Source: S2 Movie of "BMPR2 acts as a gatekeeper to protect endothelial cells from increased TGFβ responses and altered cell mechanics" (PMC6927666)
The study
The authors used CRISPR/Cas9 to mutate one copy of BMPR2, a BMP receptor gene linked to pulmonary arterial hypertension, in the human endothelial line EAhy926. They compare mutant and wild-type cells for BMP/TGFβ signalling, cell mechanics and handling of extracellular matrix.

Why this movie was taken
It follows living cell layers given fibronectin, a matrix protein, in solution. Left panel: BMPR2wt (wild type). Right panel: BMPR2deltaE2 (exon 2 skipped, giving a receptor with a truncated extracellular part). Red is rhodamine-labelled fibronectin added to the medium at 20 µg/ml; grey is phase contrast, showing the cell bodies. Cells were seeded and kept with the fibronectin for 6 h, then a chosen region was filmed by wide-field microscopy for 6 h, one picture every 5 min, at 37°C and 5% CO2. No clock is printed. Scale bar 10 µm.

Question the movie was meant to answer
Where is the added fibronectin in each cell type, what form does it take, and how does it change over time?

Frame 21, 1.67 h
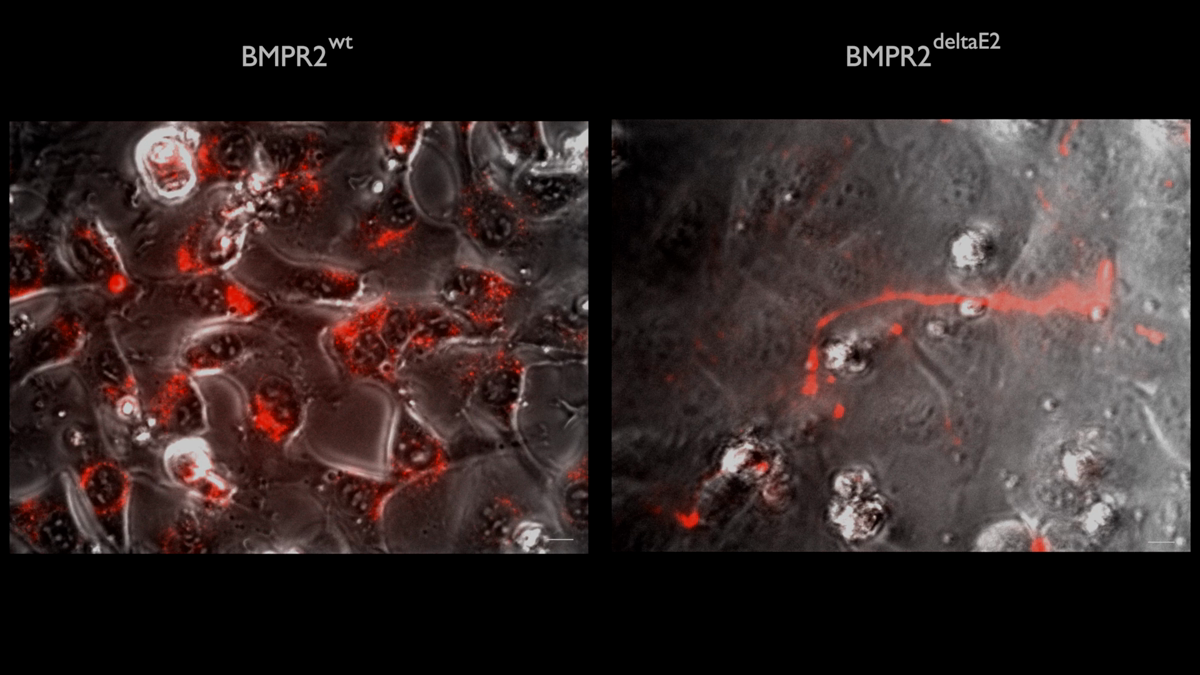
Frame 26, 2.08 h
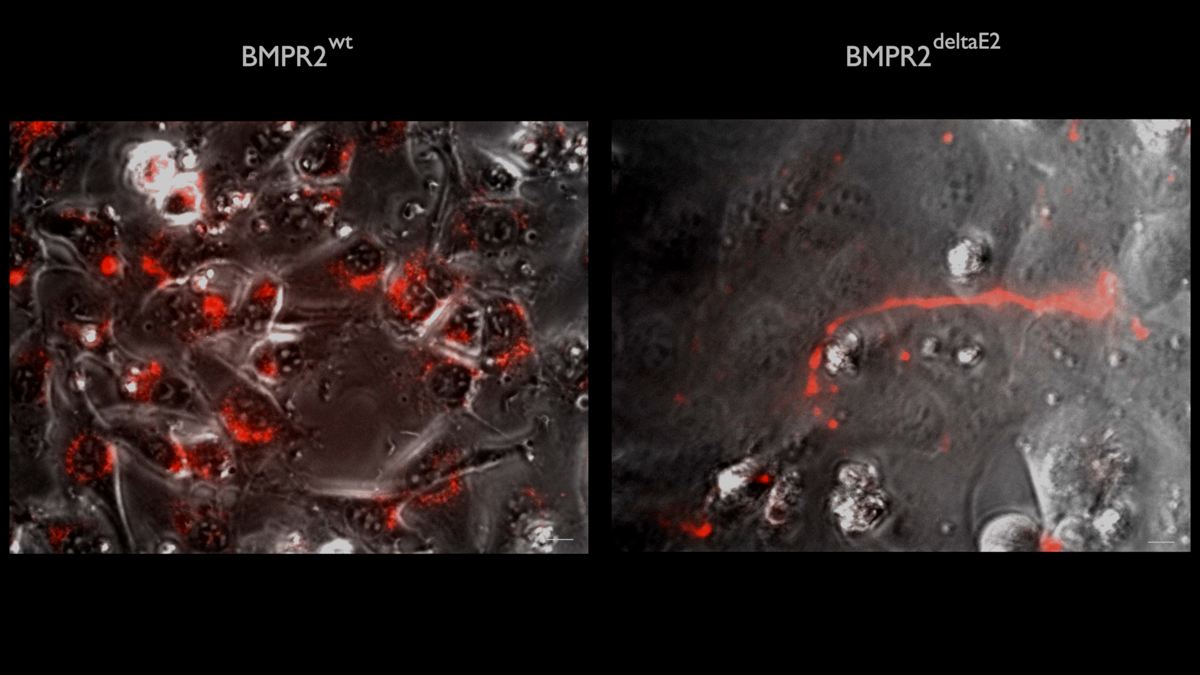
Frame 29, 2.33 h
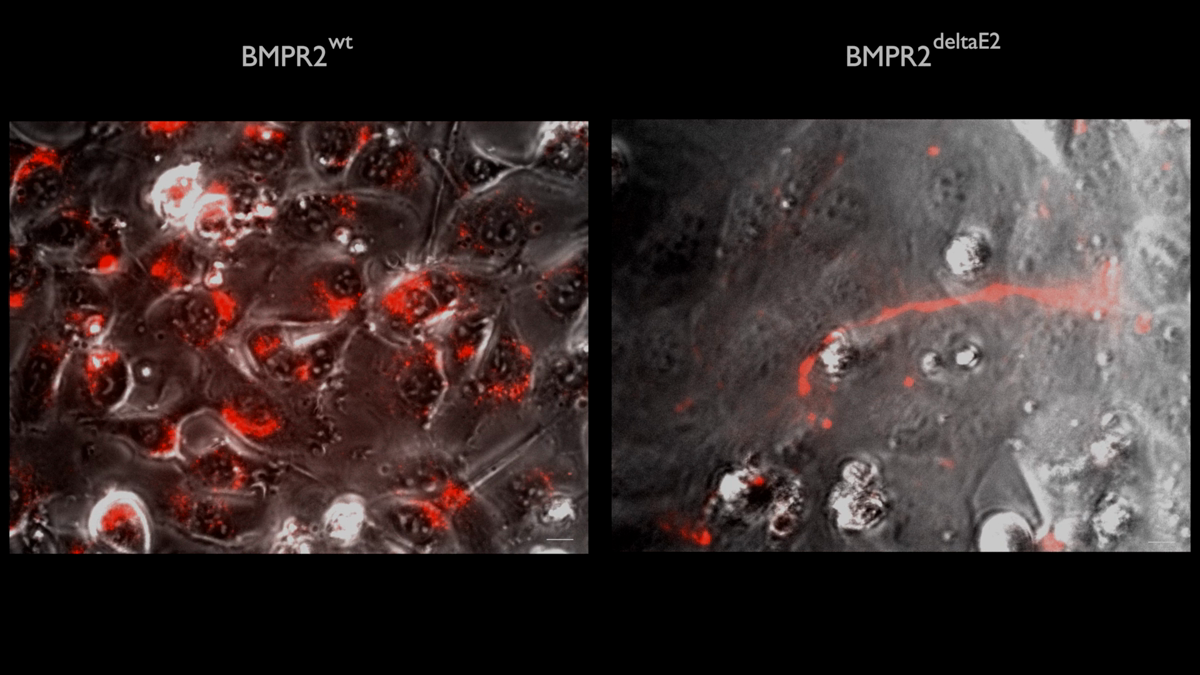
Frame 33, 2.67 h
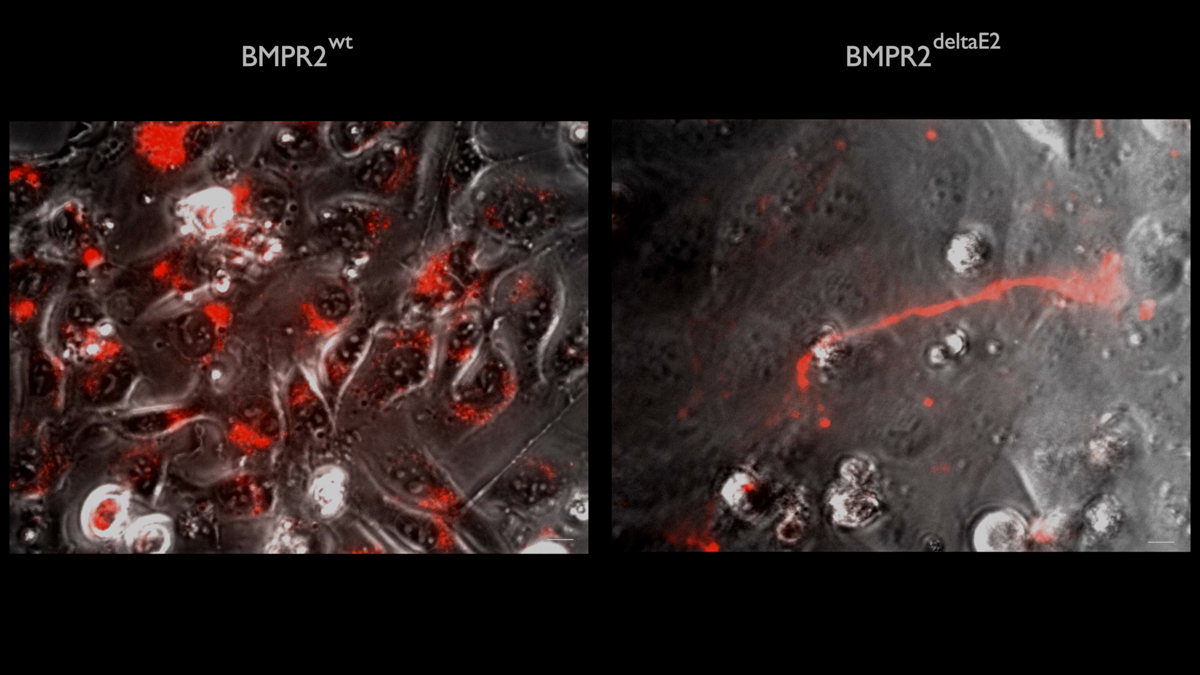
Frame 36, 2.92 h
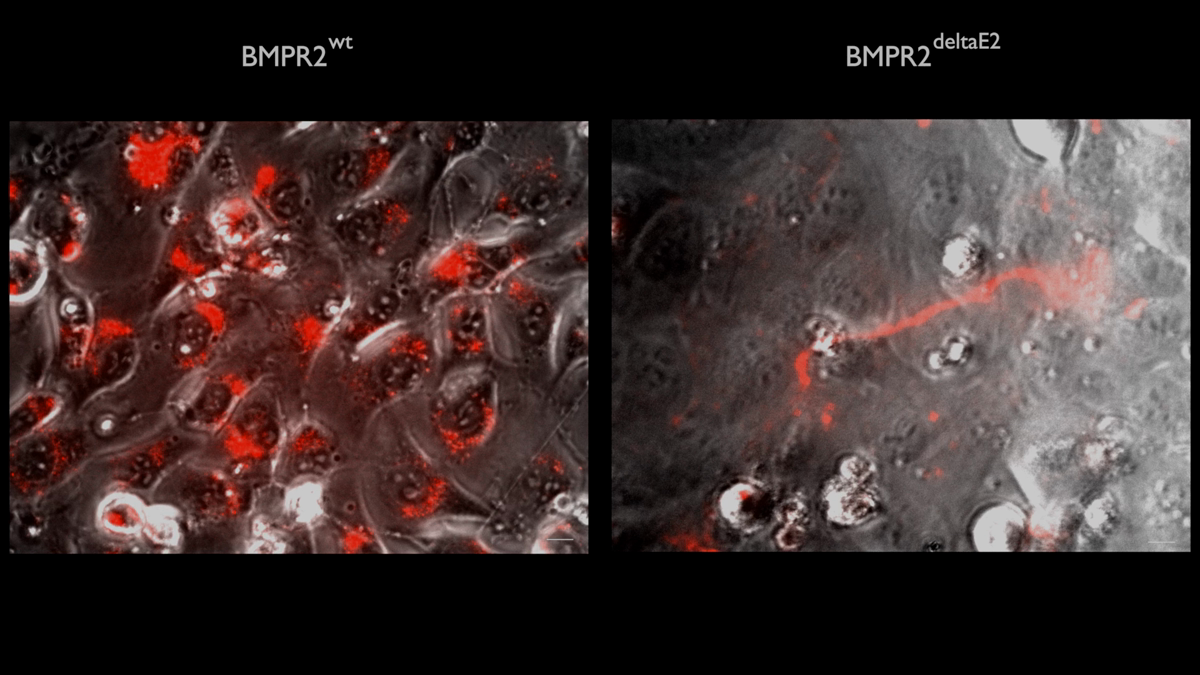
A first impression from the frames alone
A rounded body passes from the inside to the outside of the cable's bend. Seen: until about 2 h the granular rounded body lies in the angle enclosed by the two cable arms. At about 2.3-2.7 h the cable is thin or obscured beside it. By 3.4-4.1 h the cable and its new knot run along the opposite side, and this arrangement lasts to 6.00 h. The cable's thinning (2.33 h) and step (3.42 h) occurred while the two crossed. Inference: body and bundle lie at different heights, with one sliding over the other, or the body is stuck to moving cells while the cable is held elsewhere. A crossing without a break would give relative-height information that a single wide-field frame cannot. It could also explain the kink as local snagging.

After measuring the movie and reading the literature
Two rounded bodies cross one fibronectin cable
In one mutant cell layer, two of the four rounded bodies followed beside a thick fibronectin cable, possibly dead cells, ended up on its other side while the cable stayed visibly whole, though which lay on top was not tested.

Three things needed for the full interpretation are untested here: which object lies on top, whether the bodies are dead, and whether they stick to the cable. What remains is a positional observation in one field, with one cable.

The first reader's observation holds. The granular body lies about 11 µm inside the cable at frame 20, meets it at frames 36-39, and is 4-6 µm outside by frames 42-50. It is tracked throughout with no step above 8.7 pixels and stays outside to the end. The cable first swings towards a nearly still body; then the body moves across while the cable beside it hardly moves.

Is this general? Of four rounded bodies beside the cable, two crossed and two did not. The second crossing, by a smaller body, went the other way, from 34 pixels above to 56 below, between frames 1 and 26.

The cable is traceable on both sides and afterwards. Red is lost near the body at frames 36-37 and 39-41, where the composite is partly near its ceiling. A brief hidden break is not excluded, but the ends do not retract.

A further test went partly against my first reading. After crossing, the body and cable moved together (r=0.85, frames 42-60), and during the crossing the body's vertical motion followed the nearby nucleus (r=0.92). So I no longer say that it slides freely. It is more likely carried by cells and at a different height from the bundle, with some later attachment possible.

The kink also needs more caution. The cable's sag grows from 7 to 16 pixels during the crossing and is gone by frame 50, so its timing fits snagging. But it peaks 18-21 µm sideways from the body, beside the nucleus, and points opposite to the body's motion. A thin neck existed before contact. Bending by a cell is likelier, but not shown.

Fixed side views place fibrillin-1, a companion matrix protein, between nuclei, which suits a body above the bundle without proving it. The passages and figures examined do not mention the crossing, and the other movies are fixed stacks. Matrix fibres moved by cells (PMC6759523) and dead cells lying on layers (PMC5158079) are both known. What is new is only this instance. Its use is a caution: a rounded body touching the cable, or red lost beneath it, shows neither attachment nor breakage.

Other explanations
1. Body beneath the cable, about 15%. For: red over its edge in frames 28-34. Against: an additive overlay gives this in either order; the body is sharply refractile.
2. Cable breaks and rejoins, about 7%. For: red trace lost near the body in frames 36-37 and 39-41. Against: loss is local, near the composite ceiling; ends do not retract. Not excluded for about 25 min.
3. Body snags the cable and makes the kink, about 25%. For: sag grows from +7 px at frame 36 to +16 px at 44-46, as the body crosses, and is gone by 50. Against: 18-21 µm offset; opposite direction to the body's motion; peaks beside the tracked nucleus. I had rated this lower before a check.
4. Body sticks to the cable after crossing, about 30%, compatible with the best explanation. For: r=0.85 in frames 42-60. Against: it later separates to 20 px; both may simply ride the same cell.
5. Body swapped, about 2%: continuous track.
6. Drift or focus change as the cause, about 1%: relative positions change within the same frames, though whole-panel shift estimates were inconsistent.

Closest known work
PMC6759523 (opened, passages): nearest. Live imaging of collagen in bone cells; reviews fibronectin and collagen fibrils moved, stretched and pushed by motile cells. Same: fibres bend and move with cells. Different: no rounded body crossing a fibronectin cable. Left as new: only this particular crossing.
PMC5158079 (opened, passages): extruded apoptotic cells and apoptotic bodies lie on the apical side of epithelial layers. Same: dead material on a layer. Different: no matrix cable or crossing.
PMC6927666 (source, passages): same movie, crossing not mentioned.
PMC3792918, PMC12055646, PMC3365023 (search abstracts only): fibronectin-collagen assembly, fibril mechanics, embryonic matrix texture; no crossing in the abstracts.
Searches match titles and abstracts only, so absence is weak evidence.

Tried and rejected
First tracking script gave no output, rewritten. Whole-panel registration gave inconsistent long-interval shifts, so relative positions were used. First small-body track jumped to a neighbour after about frame 12 and was redone with hand-placed seeds. Column readings caught by red puncta (x=900, frames 21, 24, 28) were discarded. My earlier wording that bodies slide freely, and my low weight on snagging, were withdrawn after a check. The nucleus track rests on frame-to-frame correlations of 0.71-0.91 at the listed frames and is approximate.

